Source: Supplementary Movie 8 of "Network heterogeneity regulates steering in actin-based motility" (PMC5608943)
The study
The authors use a pulsed UV laser to print arrays of tiny spots on passivated glass, coat them with the nucleation-promoting factor GST-pWA, and grow flat, lamellipodium-like actin networks from them with purified proteins (actin, profilin, Arp2/3 complex, capping protein). There are no cells. They ask how network density and organisation affect growth.

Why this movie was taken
It tests networks grown from bar-shaped patterns whose two halves differ. Left network (Case A): both halves have the same spot density, but a different amount of nucleation factor per spot. Right network (Case B): the halves differ in spot density, but have the same amount of factor per spot. The patterns are fixed to the glass. The signal is Alexa-568-labelled actin, shown in false colour for fluorescence intensity, which the authors use as a measure of filament density. Frame interval and scale for this file are not given; the usual pattern is 3 × 15 µm.

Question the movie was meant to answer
How does each kind of two-part pattern affect the density, growth and shape of the network over time?

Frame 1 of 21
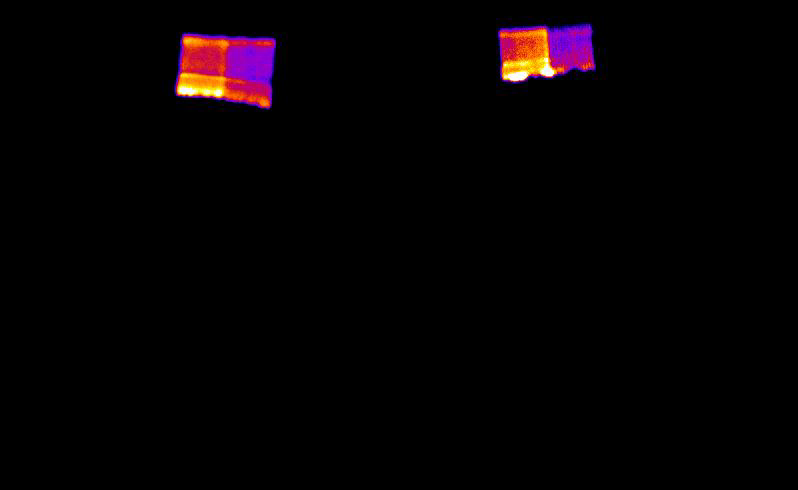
These are cell-free actin networks that grow like lamellipodia. On each printed bar, GST-pWA activates Arp2/3 complex, which branches new filaments from existing ones. Profilin-actin elongates their barbed ends near the bar until capping protein stops them, so in such assays new network inserts at the bar and pushes older network outward. The experiment asks whether nucleator amount per spot (Case A) and spot spacing (Case B) tune density and growth speed separately, and what happens when mechanically joined halves differ.

Growth is already under way. The bar probably lies beneath the upper edge, placing the oldest actin at the ragged, brightest far edge; that denser band may be a product of initial assembly. Each network has a denser left half and a sparser right half with a sharp boundary, as expected if branching is set locally by the pattern. Case B's sparse half has fine stripes along the growth axis, probably the output of separate, widely spaced spots.

The halves already differ in length: Case A's sparser half reaches slightly farther, whereas Case B's denser half does. Density alone therefore may not set growth speed, but one frame gives no rates, and the halves may have started at different times. Neither network is strongly bent yet.

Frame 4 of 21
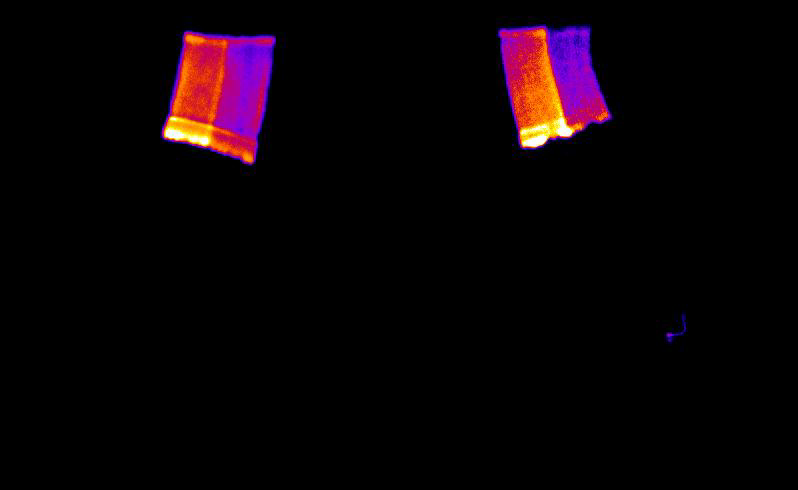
Both networks are now steering, because the two halves of each bar make actin at different speeds but stay mechanically joined. In Case A the sparser half has added roughly a quarter more length, so the network bends toward its dense side by about 9°. In Case B the dense half has added about a third more and the network bends toward its sparse side by about 11°. These are gains over the same interval, so rates differ and unequal start times alone cannot explain the length differences. The boundaries stay intact, suggesting that the branched meshwork converts unequal growth into curvature.

The bright far band moves outward at nearly constant thickness while new material fills in behind it, supporting insertion at the bar and an early-assembly origin.

Density alone therefore does not set speed. Probably, extra factor per spot draws down monomer locally and slows elongation, whereas closely spaced spots let neighbouring branches merge and push cooperatively along the growth axis. In related assays, denser nucleator patterns drove faster network growth without changing single-filament elongation (PMC6417862), which fits the second idea. The movie does not test either mechanism directly.

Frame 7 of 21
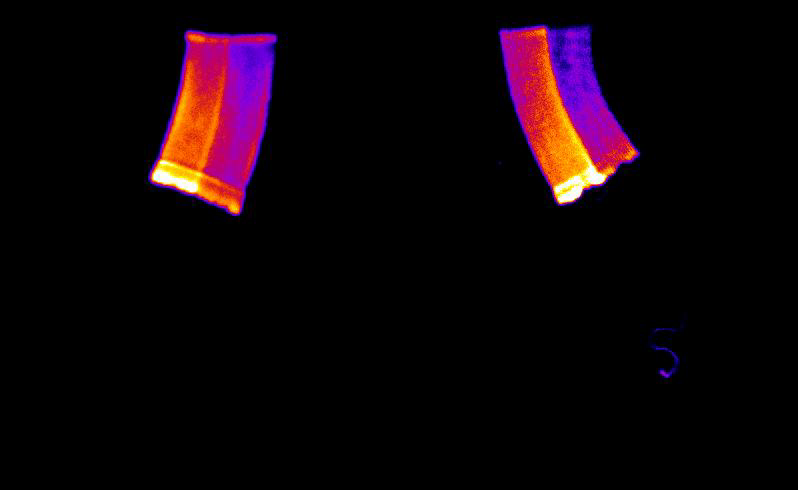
Both bars keep inserting actin at close to their starting speed, Case B's only slightly slower, and their unequal halves turn that output into arcs. Case A's sparser half again outgrows its dense partner, by about a fifth over this interval. Case B's dense half outgrows its sparse one by nearly half. The far edges have turned further, by about 5° in Case A and 14° in Case B, while each network keeps its width and an unbroken boundary. The branched meshwork is therefore cohesive enough to bend rather than shear apart. Case A's steady advance gives no sign that the shared actin pool is running out, though depletion close to individual spots remains possible.

Density also grades along the growth axis: actin near the bars is sparser than older actin farther out, most clearly in Case B's patchy sparse half. Two processes seem to contribute. The same stretch of older network brightens by roughly 15% as it is carried outward in both cases, so it probably gains labelled actin. The network leaving Case A's bar and Case B's sparse half is also dimmer than the network that left three frames earlier, perhaps because Arp2/3 activity at the bar is declining.

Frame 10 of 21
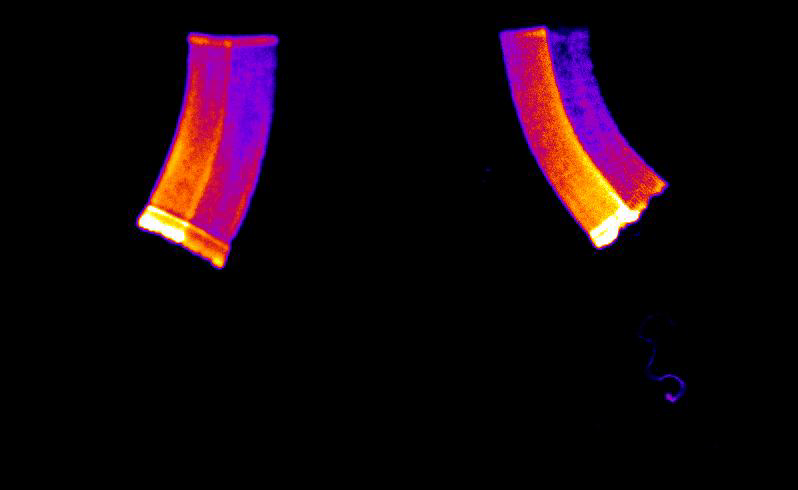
Each bar keeps feeding in network, Case A at an unchanged pace and Case B about 15% more slowly than over the previous interval, so both arcs lengthen and turn further. Case A's sparser half gains about a fifth more length than its dense partner, as before. Case B's dense half still gains nearly half more, and its far edge turns about 11° against Case A's 6°. Neither boundary opens, so branching and entanglement probably still hold the halves together.

A thin patch in Case A's sparser half travels outward with the far band. This is direct support for insertion at the bar: once made, network is carried away and keeps a record of how densely it assembled. Case A's dense half also extends its low-density stretch near the bar while older network keeps roughly its level, favouring declining filament production over later gain. Case B's older dense network brightens by about 10%, so labelled-actin gain probably continues there. Case A's growth has not slowed while its new network thins, so fewer filaments need not mean slower elongation; in Case B slowing has begun.

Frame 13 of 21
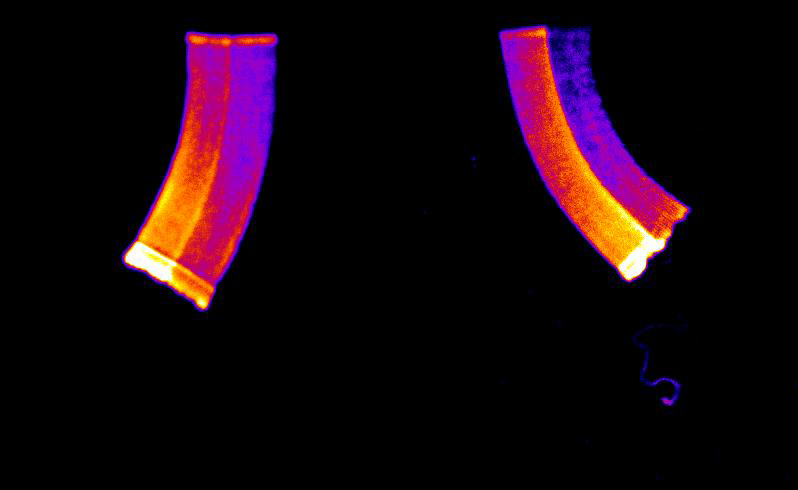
Both bars are now clearly slowing: each network lengthens about 15 to 25% less than over the previous three frames. The growth mismatch persists but looks a little smaller. Along the outer edges, Case A's sparser half advances about a sixth farther than its dense partner, and Case B's dense half between a quarter and a third farther than its sparse one, down from nearly half. The far edges turn about 4° and 7°, so much of the gentler turning follows from slower growth. Curvature already built in is carried outward, and both boundaries hold.

Network leaving Case B's sparse half keeps thinning, and its dense half thins slightly, so slower advance and sparser output now go together there. A shared cause is likely, such as declining nucleator activity or local shortage of a building block, but the movie reports neither. Case B's older network brightens by only a few percent. Case A brightens in one step between frames 10 and 11, in old and new actin together, so this is probably optical and not added filaments. Its bar in the sparser half brightens beyond that step, so actin may be building up there without being exported.

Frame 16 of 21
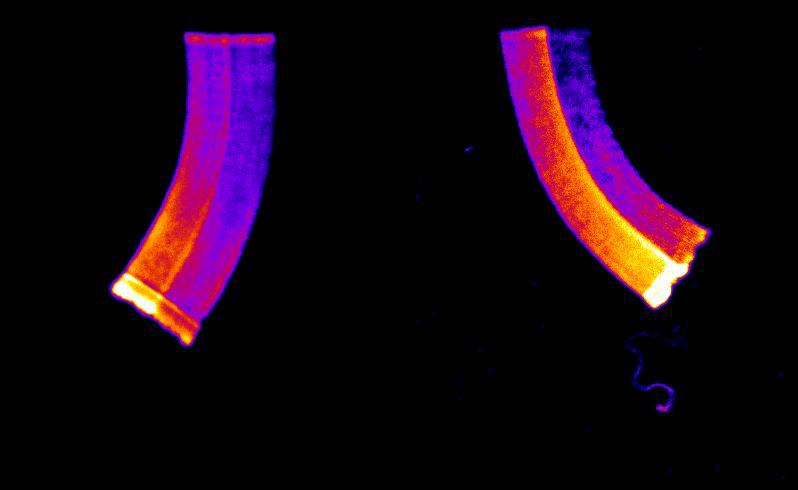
Both bars keep pushing out network but go on losing speed, to about 70% of the initial rate in Case A and a little over half in Case B. The two halves still grow unequally, so the arcs go on turning. Case A's sparser half advances about a fifth farther than its dense partner, and Case B's dense half about a quarter farther than its sparse one. Their far edges turn roughly 4° and 5°; Case A matches its last interval, while Case B turns less as its growth slows. The mismatch is therefore largely holding, and both boundaries stay closed.

Case A's dimming is probably uneven illumination or focus, because frames 14 and 16 lose about a fifth to a quarter of their signal across young and old actin together, while frame 15 returns to the earlier level. Its gradient within each frame remains: actin near the bar is sparser than older actin, fitting declining filament production. Case B does not flicker this way, and its older network brightens slightly, so later actin gain remains possible there. In both, slower advance now accompanies sparse new network, which makes falling activity at the bar a plausible common cause, though the movie does not report nucleator activity.

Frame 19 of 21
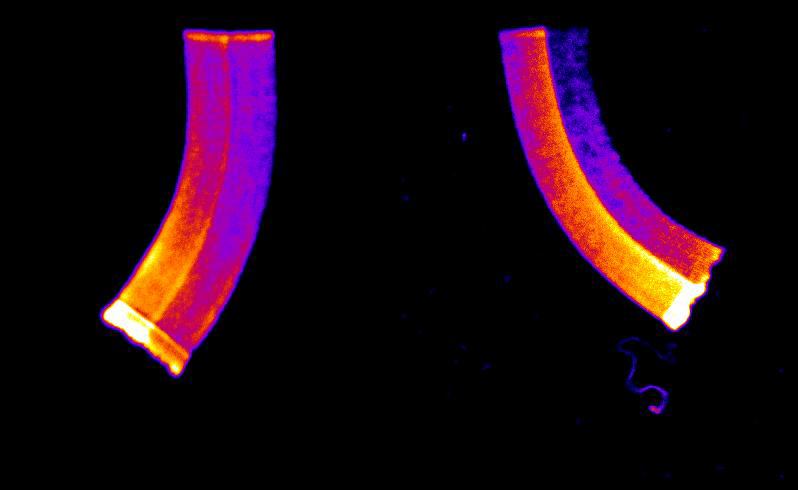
Both bars go on inserting actin, still more slowly, and the mismatch between halves keeps turning the networks gently. Case A's sparser half advances only about a tenth to a sixth farther than its dense partner, and Case B's dense half about a third farther than its sparse one. Their far edges turn roughly 3° and 4°, against 4° and 5° last time. Because growth has slowed as well, turning per unit of new length has hardly changed, so the gentler turning alone does not show that the halves' rates are converging. The networks' shape gives a second clue: the material near the bars is straighter, most clearly in Case A, which could reflect weaker recent mismatch there, although mechanical straightening near the fixed bar could look similar.

Case A's brighter signal appears at once in old and new actin and then holds, so it is probably optical and not added filaments. Both boundaries remain closed, and the thin new network still pushes out the older material as a cohesive sheet.

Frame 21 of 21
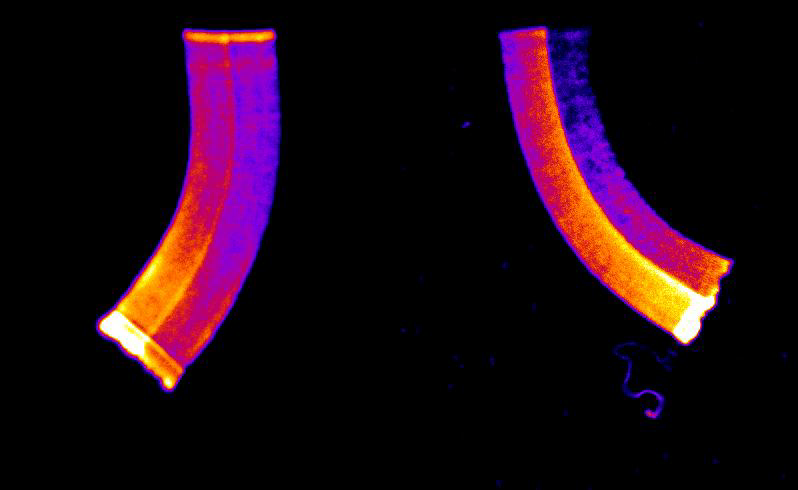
Both bars are still exporting cohesive network as the movie ends, but at only about half (Case A) and two fifths (Case B) of their initial rates, with far edges turning only about 3° and 2°. In Case A, a slightly denser stripe spanning both halves leaves the bar at about the growth speed, trailed by thinner network. The actin is therefore inserted at the bar in both halves together, and a brief change there probably left this record. Case A's bar itself brightens by about a quarter while old network does not, so actin is probably accumulating there without being exported, although a focus change at the glass is possible.

Case A's newest network now bows toward its sparse side while its far end still turns the other way. Drag on the long arc may be bending the base, so the straight base I noted at frame 19 is weak evidence for converging growth rates.

Overall, nucleator per spot and spot spacing steer in opposite directions: the sparser half leads in Case A, the denser half in Case B.

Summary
These cell-free networks behave like lamellipodia fixed at their base. Arp2/3 complex, activated at the bar, branches new filaments; profilin-actin elongates them and capping protein stops them. New network enters at the bar and pushes older actin outward, as shown by the dense far band, already present at frame 1, riding outward ahead of new material. From frame 1 to 21 both networks lengthened about five- to eightfold, but growth slowed: Case A held its pace until about frame 10 and Case B slowed earlier, ending at about half and two fifths of their initial rates. Times can be given only as frame numbers, but the study's clocked Supplementary Movies 6 and 7 also slow, so this is probably a property of the assay. The halves stayed joined, so unequal growth became curvature. Case A arced toward its dense half and Case B toward its sparse half, visibly by frame 4, and by frame 21 their far edges had turned roughly 33° and 53°. Turning slowed late, largely because growth slowed, with mechanical effects such as drag on the long arc also possible. Newer network was generally sparser than older network, probably through declining filament production and, most clearly in Case B, later actin gain by older network.

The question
The movie answers partly: clearly for density and shape, less for the cause of growth. In both patterns one half stays denser, with a sharp boundary (frames 1–21). I infer that the dense half has more factor per spot in Case A and closer spots in Case B. In Case A the sparser half grows faster, ending about a fifth longer; in Case B the denser half ends about a quarter longer. The networks therefore curve in opposite directions (frames 4–21). Density alone does not set speed; how the nucleator is arranged matters. Local monomer depletion (Case A) and cooperative pushing by neighbouring branches (Case B) remain guesses. Case B has support: patterns of two spot densities coated with the same nucleator concentration also steer toward the sparser side (PMC6417862), as do the six graded networks of Supplementary Movie 9. Each case here has one network, and joined halves constrain each other, so free growth speeds are not measured. Some networks in Movies 6 and 7 that look uniform across their width also curve, by up to Case A's amount, so unequal half lengths need repeats before Case A's arc is credited to its pattern.

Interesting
First, Case B's dense half is densest beside the boundary and sparser toward its free side (frames 1–21). The lagging half may hold back and compact its neighbour, or the coating may be uneven. The gradient is clear, the cause uncertain. Laser-cutting the boundary, or growing the dense half alone, would test this.

Second, new network thins and growth slows, but not in step: Case A thins before frame 10 at steady speed, and its bar is bright at frame 21 beside sparse exported network. Nucleator activity may decline, a component may run short locally, or actin may be trapped at the bar. I am sure of the slowing, fairly sure of the thinning, less of the accumulation, because Case A's signal fluctuates optically. Labelled Arp2/3 and GST-pWA, two-colour actin pulses, and a refill with fresh proteins late in growth would separate these.

Third, a thin, curled actin strand appears away from the bars at frame 3 and lengthens from its faint end, carrying its hooked bright end away. A stray nucleator patch may make a network too narrow to stay straight. This is a guess; printing isolated single spots and narrow bars would test it.

